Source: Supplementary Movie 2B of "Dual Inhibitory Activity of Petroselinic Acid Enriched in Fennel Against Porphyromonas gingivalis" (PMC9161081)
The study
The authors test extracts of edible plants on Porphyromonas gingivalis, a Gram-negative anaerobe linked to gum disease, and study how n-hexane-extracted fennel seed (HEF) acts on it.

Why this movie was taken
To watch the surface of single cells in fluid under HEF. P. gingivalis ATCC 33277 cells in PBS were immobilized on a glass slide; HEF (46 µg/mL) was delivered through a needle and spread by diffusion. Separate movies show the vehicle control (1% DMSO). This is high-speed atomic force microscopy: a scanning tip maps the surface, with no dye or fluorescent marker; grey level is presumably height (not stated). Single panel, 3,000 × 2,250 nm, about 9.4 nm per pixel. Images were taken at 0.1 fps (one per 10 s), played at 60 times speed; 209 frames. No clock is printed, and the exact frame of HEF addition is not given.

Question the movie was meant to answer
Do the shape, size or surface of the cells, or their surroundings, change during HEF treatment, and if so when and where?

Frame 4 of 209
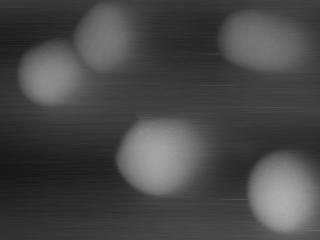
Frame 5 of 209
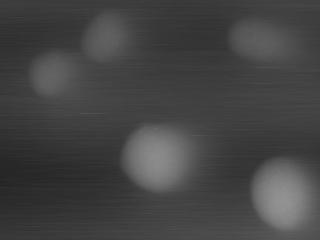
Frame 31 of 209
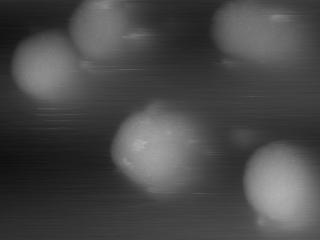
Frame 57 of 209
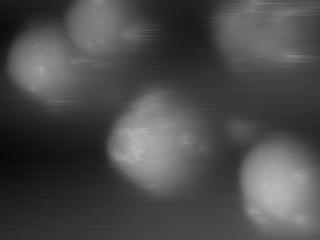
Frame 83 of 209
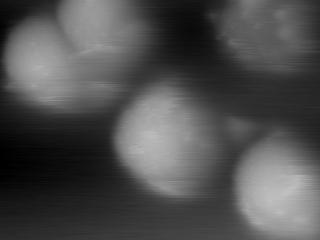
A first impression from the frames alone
One cell rounds up and swells for under a minute, then loses its dome in a single scan. Seen: the cell is steady to about frame 50, rises roughly 30% against the nearest paired cell by frame 55, and rounds from oval toward spherical. It becomes streaked at 56, and by frame 61 is a nodular body below half its peak height. Known: the wall sets cell shape and carries turgor, and complement-attacked E. coli swell before the inner membrane fails (cited in the notes). Inference: rounding before collapse suggests the load-bearing envelope yields, not just that the outer membrane roughens. A real-time swell-then-burst sequence would help separate mechanical weakening from simple permeabilization, in which turgor should fall without swelling. It is one cell, and loosening and tipping is the main alternative.

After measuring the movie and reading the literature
Treated bacterium rounds, swells, then bursts
One of eight gum-disease bacteria measured under fennel extract rounded and swelled for about 50 seconds and then collapsed into a lumpy remnant, an event the source paper already shows as "explosive lysis" and matches in time with its plot of cell area.

What cannot be tested comes first. The movie has no dye, no calibrated height, no retrace and no osmotic test, so it cannot show why this cell changed shape or whether its wall failed before its membranes leaked.

What is seen is clear in one cell. P. gingivalis is a short oval rod whose envelope resists internal pressure. The far upper cell is steady at 56-59 grey levels above its floor, then climbs to 88 over five scans (50 s), while the upper cell on the same scan lines stays at 65-70. Against that neighbour the rise is a third. A tipping cell should narrow. This one rises on both flanks of its short axis while its long axis hardly changes, so the outline goes from aspect 1.46 to 1.09. Fixed thresholds, the field edge and tip broadening exaggerate the area gain, and one flank was already briefly raised at frames 48-49.

The dome is lost in two steps: a third of centre height in one scan at frame 56, a short plateau, then 40% of peak by frame 61, with a nodular remnant. By the 98th percentile the remnant is still 55% of peak.

How common is it? By one rule applied to every cell, 1 of 8 HEF cells and 0 of 7 vehicle cells show this fast rise and fall. The middle cell of the other HEF movie swells and drops more loosely, but it fails the rule, was already nearly round, and shares a grey rise with its neighbours. So the rounding sequence stands as a single-cell event here.

Swelling followed by lysis is the best reading of this cell (about 90%). Wall yielding before permeabilization is only one route (about 30%): leakage of small solutes can draw in water and swell a cell too. The tip may have helped the final rupture.

The event belongs to the source paper. Its text says treated cells swelled, exploded and shrank. Figure 1D row (b) shows this very cell from 08:10 to 09:30 as explosive lysis followed by vesicle production. Supplementary Figure 4 plots area for three treated cells, one with an explosion arrow at 9 min, against three controls. Supplementary Figures 1 and 2 show vesicle-covered cells by SEM. Only the 10 s height trace, short-axis rounding and two-step collapse are extra.

Rounding then explosion within a minute is well described in P. aeruginosa, and AFM swelling before membrane failure in complement-treated E. coli. The observation is sound; the finding is not new.

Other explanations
1. Loosening and tipping or standing up: about 5%. Predicts smaller footprint as height rises; both short-axis flanks rise and the long axis does not shorten; the remnant stays in place. Raw height would settle it and is not available.
2. Display rescaling, levelling or drift: about 2%. Same-line neighbour flat, no whole-image jump at 50-56. Background darkening on the left does add to apparent height on that side.
3. Softer or stickier surface, or tip contamination: about 5% as main cause. Streaks at 56-58 are on this cell only and follow the rise; they do make heights at 56-58 unreliable.
4. Permeabilization first, then colloid-osmotic swelling: not excluded; shares the 90% with wall yielding.
5. Tip-triggered rupture of an already swollen cell: not excluded for the moment of bursting; vehicle cells survive the same scanning, but they are not weakened.

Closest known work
PMC9161081 (source, opened) is nearest: same cell, same frames, same swell-explode-shrink reading. Left as new: only a 10 s height trace, the short-axis rounding and the two-step collapse of one cell.
PMC4834629 (opened): P. aeruginosa rods round up in <5-10 s; 86% of 150 round cells survive <60 s; dye excluded until explosion; fragments form vesicles. Same sequence and time scale; differs in organism, endolysin cause and optical imaging.
PMC11612287 (opened): AFM of complement-treated E. coli, 5-10% swelling immediately before inner-membrane permeation, attributed to turgor. Same logic; much smaller swelling, no collapse to a nodular body.
PMC8538566 (opened): same AFM system and species under curry-leaf extract; aberrant blebbing, no swelling sequence in the passages read.
PMC8289217 (search listing only): phage-driven explosive lysis in E. coli.

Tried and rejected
Claim of a repeat in Area-3: withdrawn as a strict repeat. Its middle cell enlarges (half-height area 3679 to 5792 px, frames 16-21) then drops, but a grey rise affects all three cells, its largest 5-frame relative rise is 13%, and its aspect is already near 1 (1.13, then 1.02, then 1.18-1.25), so it does not round from oval.
Wider claim that HEF cells generally burst this way: rejected, 1 of 8. Other main-movie cells at frames 82-108 change more slowly.
Tipping and display jump: tested, not supported.
Glitch frames gave false spikes in fixed-box ratios (Area-3 frame 114; Area-2 frames 30-41), so controls are counted after frame 45. This leaves early vehicle frames untested.
Trace/retrace, dye and osmotic tests cannot be run from this file.

